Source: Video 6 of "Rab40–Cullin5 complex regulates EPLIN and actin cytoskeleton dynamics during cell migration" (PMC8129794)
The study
The authors work with MDA-MB-231 human breast cancer cells and ask what the small GTPase Rab40b does in cell migration through its SOCS box, the part that binds the ubiquitin ligase scaffold Cullin5. They use a mutant, Rab40b-4A, in which the LPLP motif of the SOCS box is changed to AAAA to weaken Cullin5 binding.

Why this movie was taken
It belongs to a set of three comparing lamellipodia in control cells, cells stably expressing FLAG-Rab40b-4A, and cells lacking Rab40a, b and c. This one is the FLAG-Rab40b-4A condition. Cells were plated on collagen-coated glass-bottom dishes overnight and filmed at 37°C by DIC (transmitted light, greyscale, no fluorescent marker). Single panel, showing part of one cell and the cell-free area around it. 50 images, one every 3 s, about 2.5 min in all. No clock, label or scale bar in the frames; scale not known.

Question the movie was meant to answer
How do the lamellipodia and their plasma membrane edge behave over time in a cell expressing this mutant?

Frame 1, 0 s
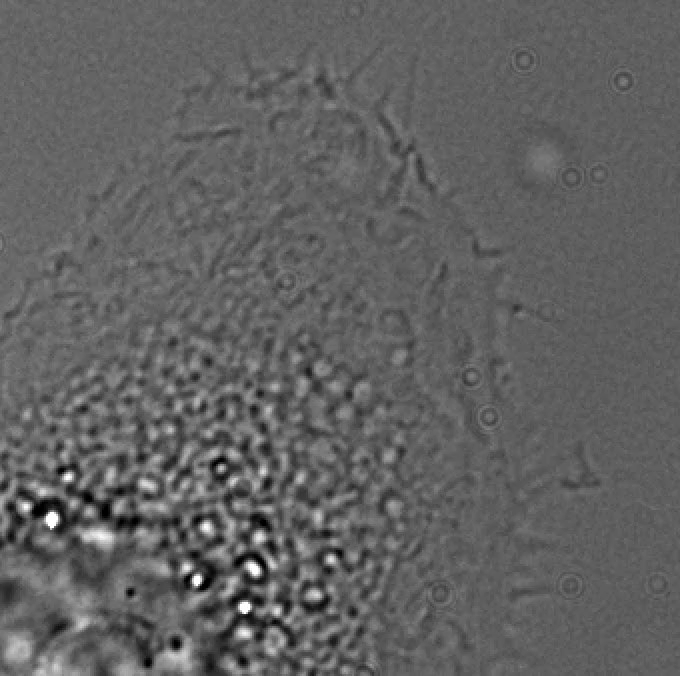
A spread MDA-MB-231 cell has extended a broad, very thin protrusion over collagen. Its cell body carries the densely packed organelles, with vesicles and refractile granules crowding around what is probably the nucleus at the lower corner. Toward the margin this granular cytoplasm gives way to a nearly organelle-free sheet, as expected where a flat actin network excludes large organelles.

In migrating cells generally, Arp2/3-branched actin polymerises against the membrane and pushes the lamellipodium out, while retrograde flow and myosin pull the network back. Adhesions decide how much of that push becomes advance; poorly anchored edge lifts into ruffles. Rab40b, through its SOCS box, is thought to direct Cullin5 to ubiquitylate chosen proteins. The 4A mutant weakens that link, so the movie probes whether the edge still protrudes, ruffles and retracts normally.

At the start the edge is uneven. Short, dark, linear folds cluster at the tip and upper flank, probably ruffles or thickened membrane, alongside fine spikes that could be filopodia or retraction fibres. The longer side margin is smoother and faint, with a few thin processes projecting beyond it. Faint streaks within the sheet may be actin bundles or dorsal folds. One frame cannot tell advance from retraction.

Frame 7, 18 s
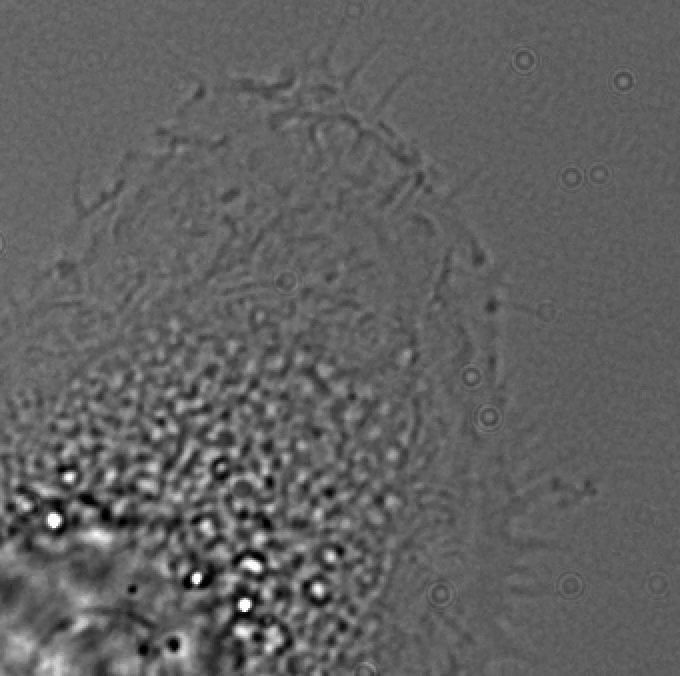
The lamellipodium is remodelling its edge without clear net advance over these 18 s. Folds at the tip are rearranged every few seconds while the overall outline stays nearly in place. On the outer shoulder, short separate folds give way to a longer, more continuous one running just behind the margin, and a new dark fold with a spike appears on the opposite flank. This fits membrane lifting into small ruffles, probably where actin keeps pushing but the edge is poorly anchored, although DIC shows neither actin nor adhesions.

Along the side margin, a dark knot draws steadily inward, leaving a thin thread reaching outward, so this process behaves like a retraction fibre or a shortening filopodium. Just above it, an angled spike folds down into a compact spot. Farther down, a forked process becomes a row of beads by 3 s.

Organelles jostle locally without streaming into the sheet. Without the control movie, none of this can be assigned to the mutant.

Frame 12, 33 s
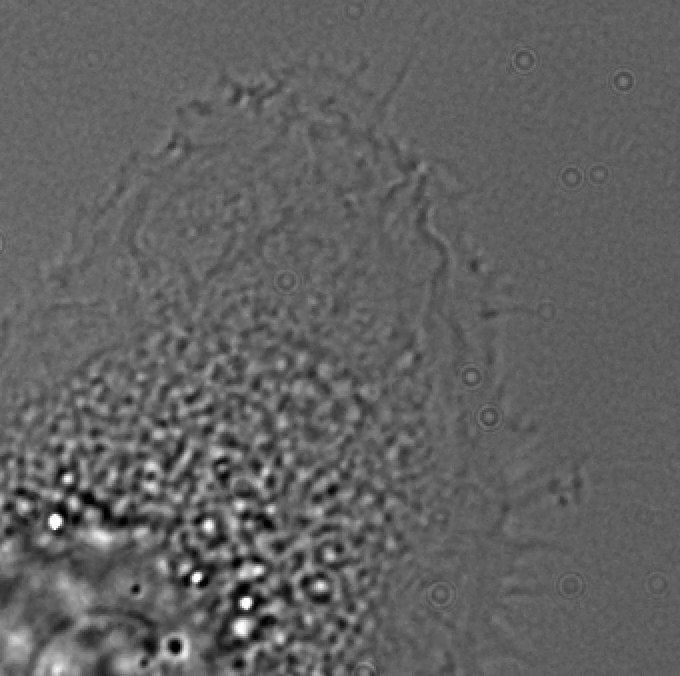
The lamellipodium begins a local protrusion at the corner between tip and outer shoulder, while the folds behind it start moving rearward. From about 21 s a faint, thin margin bows out between the bases of the spikes there, and by 33 s it is a scalloped line ahead of the long shoulder fold, which has broken into short pieces. This is probably a veil pushed out by actin assembly between filopodium-like supports; the rest of the outline does not advance.

Farther down the side, separate segments link up, and by 33 s they form one sinuous fold well inside the edge. Folds at the tip, shoulder and upper side drift inward while refractile granules near the nucleus hold position. Rearward flow in the sheet, rather than movement of the whole cell, therefore probably carries them. The inner flank loses its spike and gains a faint curved fold parallel to the margin.

The side knot barely moves now, with its thread still attached, so its earlier withdrawal has slowed. The beaded process straightens and reaches outward until 24 s, then bunches up and its tip swings sideways, as a flexible, poorly attached process would.

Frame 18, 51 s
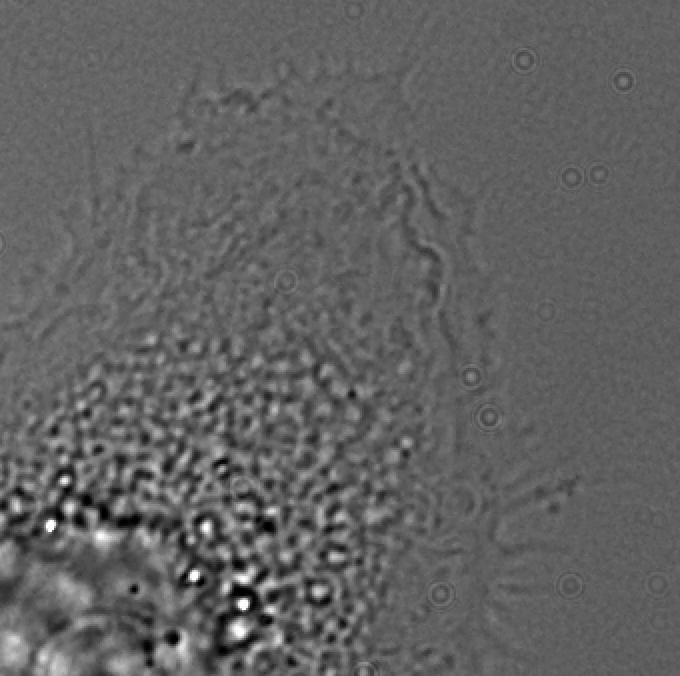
The lamellipodium keeps pushing its veil outward at the tip-shoulder corner while carrying folds rearward behind it. The scalloped margin spans the gap between the tip and its neighbouring spike by about 42 s. Near the spike it goes on advancing to 51 s, gaining about 7% of the tip-to-organelle distance in this interval, so this is real local extension. It probably reflects actin pushing a thin membrane sheet forward between filopodium-like supports.

The upper part of the sinuous side fold shifts inward, farther than the slight drift of the cell body, while its lower end stays nearly in place. Protrusion at the margin and rearward movement behind it thus run side by side. From about 42 s a second fold begins beside its upper end, on the edge side, either as a separated branch or as membrane buckling again. A faint, thin margin also becomes visible beyond both folds, possibly another veil starting there.

Folds on the inner flank weaken, and a long, fine process becomes visible there late in the interval. The side knot loses its visible thread and ends slightly farther inward, consistent with renewed withdrawal or detachment. The beaded process straightens outward again, reinforcing its flexibility.

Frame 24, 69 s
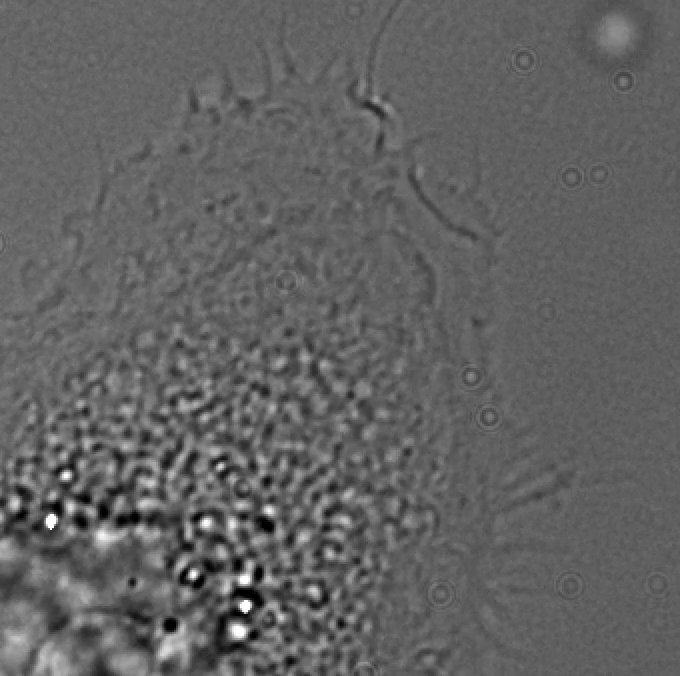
The lamellipodium now turns its shoulder protrusion into a ruffle and pulls it back, while the neighbouring upper side margin pushes out. The veil's free margin beside its spike becomes a fold by 57 s, darkens by 60 s, then kinks as it moves inward, giving back nearly a tenth of the sheet's depth by 69 s. The edge has probably lifted off and been swept rearward, so extension passed straight into retraction at this corner. The spike swings inward with the fold and lengthens into a long, curved process, either a growing filopodium or a fibre left behind.

Along the upper side, the faint outer margin moves outward from about 51 s by a similar distance. Behind it the second side fold straightens and extends at its lower end, while the first moves inward and fades. Neighbouring stretches of edge are therefore in opposite phases, as local bursts of actin assembly could explain.

At the tip, continuous folds resolve into dark spots beneath lengthening, filopodium-like spikes. The inner flank develops a clearer, wavy margin. The beaded process briefly bends at 60 s, then straightens, again showing flexibility.

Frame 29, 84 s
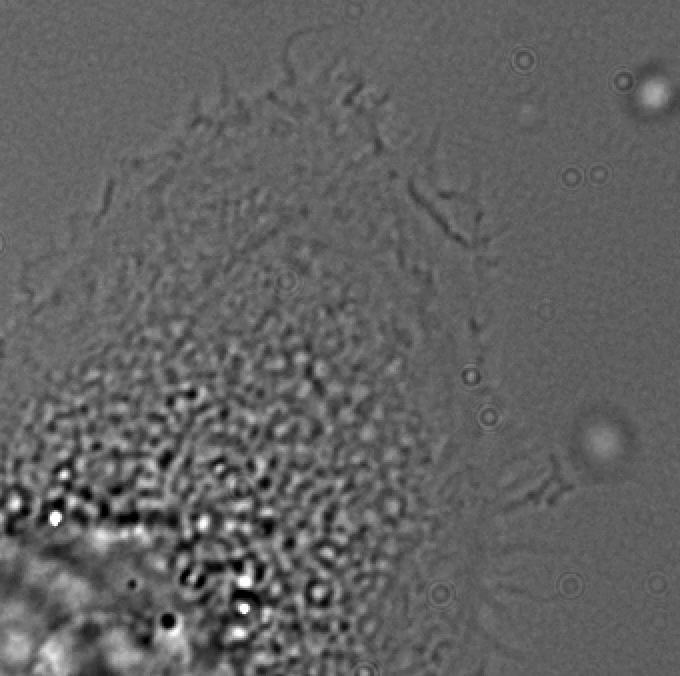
The lamellipodium finishes drawing in its shoulder ruffle and retracts part of its tip. The compact shoulder fold lengthens and curves by 75 s while still travelling inward, then breaks into weaker pieces by 84 s, so strong folding there lasted about 20-25 s. Its long process loses visibility early. A faint thread lying sideways from the shoulder at 78-81 s may be the same process swung over, suggesting it was free of the collagen.

The upper side margin stops advancing at about 78 s, and the straight fold behind it is now carried inward too, its lower half most. From about 72 s a small fold rises on its edge side, so membrane buckles again ahead of an existing ruffle; the older side fold meanwhile breaks up. Protrusion on this stretch thus appears to give way to rearward movement about 25 s later than at the shoulder.

At the tip, one spike bends progressively into a hook, while the dark bases nearest the inner flank shift inward, probably local retraction. The beaded process kinks from 72 s and becomes forked, either folding on itself or branching. Actin assembly apparently still drives repeated ruffling, but without sustained advance.

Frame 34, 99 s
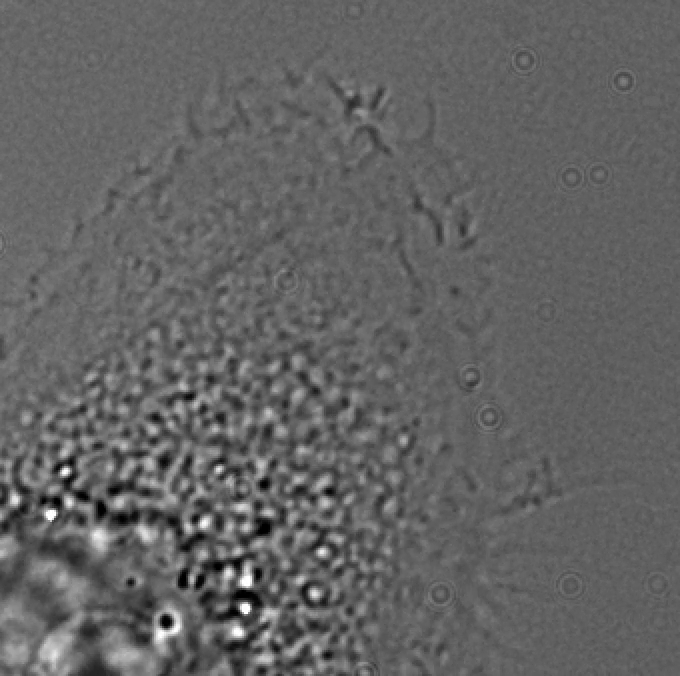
The lamellipodium returns to folding at its outer shoulder, so the dispersal there was a pause between bursts rather than the end of activity. From 87 s the weak pieces kink together, and by 96-99 s they form a compact, branching cluster. Membrane is probably being lifted and gathered there from several directions, as when branched actin grows under poorly anchored edge. Just outside the shoulder, a thin upright process becomes curved from about 93 s, with a faint margin between it and the cluster that could be another veil.

Along the side, the first small edge-side fold fades by 93 s. A second one, rising at the side corner from 84 s, joins the straight fold's lower end by 87-90 s and makes a V. The V then separates at its base, and both limbs move inward together. Rearward movement therefore spans this stretch of edge, as its thin margin is probably being folded back.

The tip's hooked spike is still long at 90 s but is cut to a short stub by 93 s, fitting retraction or collapse, or lifting out of focus. Inner-flank folds link into a scalloped line along the margin. The forked process closes into a loop, then bunches, favouring self-folding over branching. The overall outline still shows no sustained advance.

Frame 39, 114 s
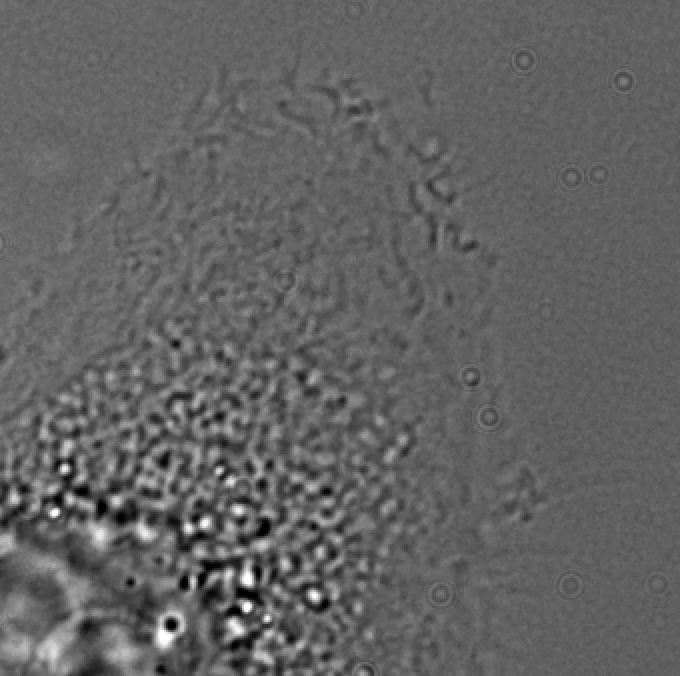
The lamellipodium folds back its thin upper side margin, and its strongest ruffling moves there from the outer shoulder. The shoulder cluster rounds up by about 105 s and then weakens into fragments. From 102-105 s, short folds appear between it and the older side pair, and by 108-111 s they form a zigzag that is still changing at 114 s. These folds start near the former margin and move inward, while the thin sheet beyond them is lost from view. The veil there has probably lifted and collapsed, as the shoulder's did earlier, though a local flare of actin assembly may contribute. The curved process just outside shrinks from 105 s and is lost by 111 s, consistent with the margin that held it folding in.

The tip puts out a thin spike, short at 102-105 s and longer by 111-114 s, probably a growing filopodium, while a curved fold forms behind it from about 108 s. Inner-flank folds lose contrast, but changing texture across the sheet suggests a focus shift contributes.

The looped side process collapses into a compact bunch, yet its long outer thread stays almost in place. The inner part is therefore flexible, while the thread is probably anchored to collagen.

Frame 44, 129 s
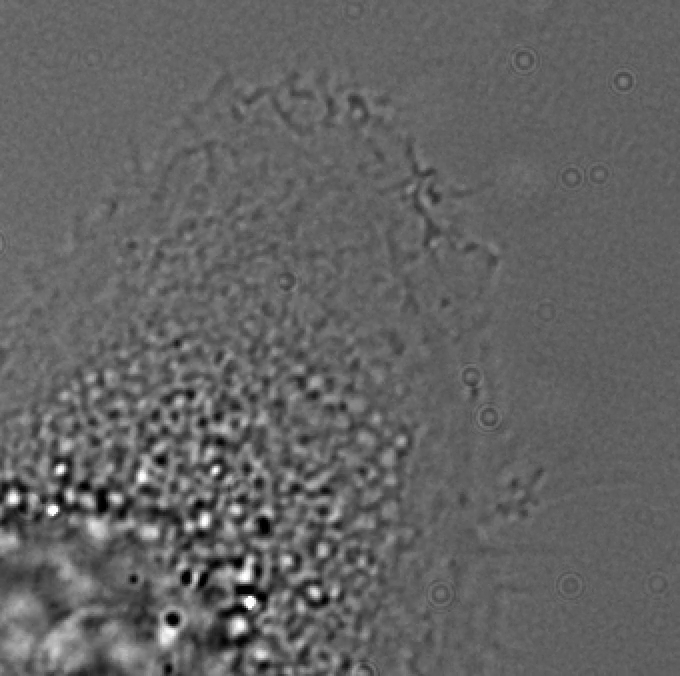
The lamellipodium sustains its ruffling on the upper side margin, where separate folds now merge into one branched ridge. The zigzag pulls together and shifts slightly inward by 120-123 s. By 126-129 s it forms a star-like knot, with its lower limb joined to the old V's inner fold. This fits neighbouring ruffles being drawn together by rearward flow while actin assembly keeps lifting membrane, although DIC cannot separate the two. A fine process reaching outward from the knot becomes clear from 123 s, possibly a filopodium or a fibre left by the withdrawing edge.

The tip's thin spike tilts at 117 s and is nearly lost from view by 120 s, so its growth was brief, and the folds there link into a wavy, looped line. A curved fold also appears well inside the inner flank by 126 s.

A small dark fragment lies free outside the shoulder at 114-120 s, changing place and orientation between frames, and has left by 123 s. It may be a piece shed where the curved process had been, or drifting debris; no attachment to the cell is visible. The side thread stays fixed, supporting anchorage, and the outline still does not advance.

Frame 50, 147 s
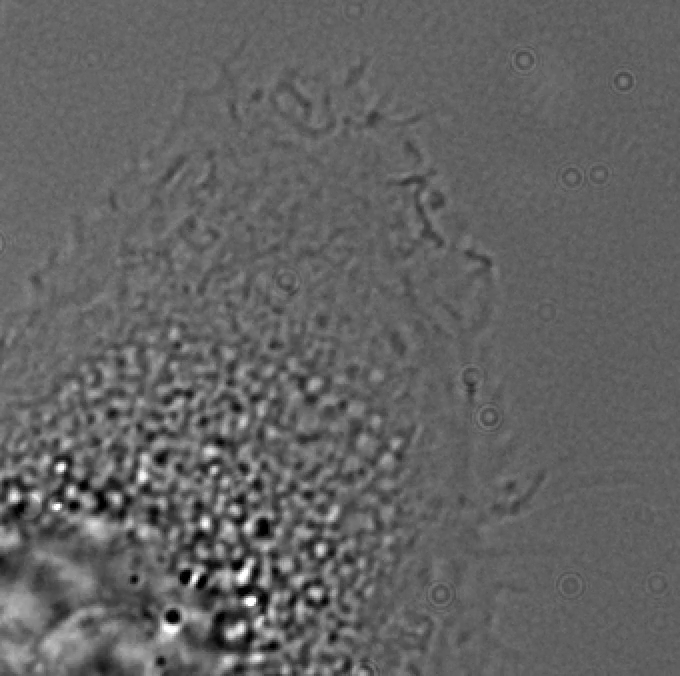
The lamellipodium unwinds its side ruffle while the tip puts out new processes, so ruffling again shifts along the edge without carrying it forward. From about 138 s the star-like knot opens into one bent fold, leaving a small round spot on its margin side, and its fine outward process is lost from view. The fold barely moves inward, so it is relaxing or rearranging in place, and rearward flow need not dominate here.

At the tip, a spike next to the inner flank lengthens from about 141 s, and the compact shoulder fold extends a thin sideways process; both are probably filopodium-like. The inner-flank margin becomes clearer and scalloped, probably thin veils between supports, though focus may contribute. Behind it, the curved fold breaks into short, straight pieces.

The side bunch straightens again while its outer thread stays put, supporting a flexible, anchored process. The recording thus ends with active membrane remodelling but little net advance; attributing that to Rab40b-4A needs the control.

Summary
In lamellipodia generally, branched actin pushes the membrane outward, retrograde flow and myosin pull the network back, and adhesions set how much of the push becomes advance. Here the cell kept a broad, thin, organelle-poor sheet over collagen and ran local protrusion-collapse cycles along its margin. At the tip-shoulder corner a thin veil spread from about 21 s to 51 s, gaining about a tenth of the sheet's depth; from 57 s its margin folded and was carried back past its starting line by about 85 s. The upper side margin advanced from about 51 s to 78 s, then folded inward, its ruffles merging into a star-like knot by 129 s that opened into one bent fold by 147 s. From about 18 s, folds at the tip, shoulder and sides mostly moved rearward, while granules near the nucleus shifted only slightly. Filopodium-like spikes came and went at the tip, and the lower side margin withdrew slowly. The organelle-rich cytoplasm hardly advanced into the sheet.

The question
The movie answers this partly. This cell's edge does protrude, but each protrusion lasts about 30 s and then lifts, folds and retracts, so nothing is gained (corner at 21, 51 and 84 s; upper side at 51, 78 and 114 s) and the lower side is lost. Poor anchorage is a plausible cause, but unlabelled DIC shows neither adhesions nor actin, and focus shifts limit confidence in the faintest margins. In the matching control movie (Video 5), one cell carries a dense belt of ruffles that start at the edge and run inward almost continuously; a point near its margin is crossed by dark folds about 4-10 times in 147 s, against about 1-3 times here. The knockout cell (Video 7) is intermediate. This suggests sparser, more episodic ruffling with Rab40b-4A, but one cell per condition and unknown scales cannot prove it. In later work on this cell line, the Rab40-Cullin5 complex ubiquitylates Rap2, which is recruited to retracting ruffles and limits RhoA there; without Rap2, ruffles are less frequent and retract farther (PMC12752515). The pattern here is compatible with that, but the movie does not report Rap2 or RhoA.

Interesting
1. The corner and the upper side go through the same advance-then-collapse sequence about 25 s apart. This could reflect excitable actin assembly spreading along the edge, or adhesions failing at each place in turn. The sequence is fairly certain; the mechanism is a guess. Edge kymographs with labelled actin, Arp2/3 and paxillin would test it.

2. New folds rise on the edge side of existing ruffles (42-45 s, from 72 s, from 84 s) and then move inward. Repeated buckling could mean the membrane edge is reloaded after each lift. Confidence is moderate, because one could be a branch that separated. Faster imaging with a membrane dye and actin speckles, in several control and mutant cells, would distinguish these.

3. The side process bends, loops and bunches inward while its outer thread stays put (84-147 s). It could be a retraction fibre, anchored distally but slack near the cell. Confidence is moderate for anchorage and low for identity. Interference reflection imaging and labelled integrin, or cutting the thread by laser, would test attachment and tension.

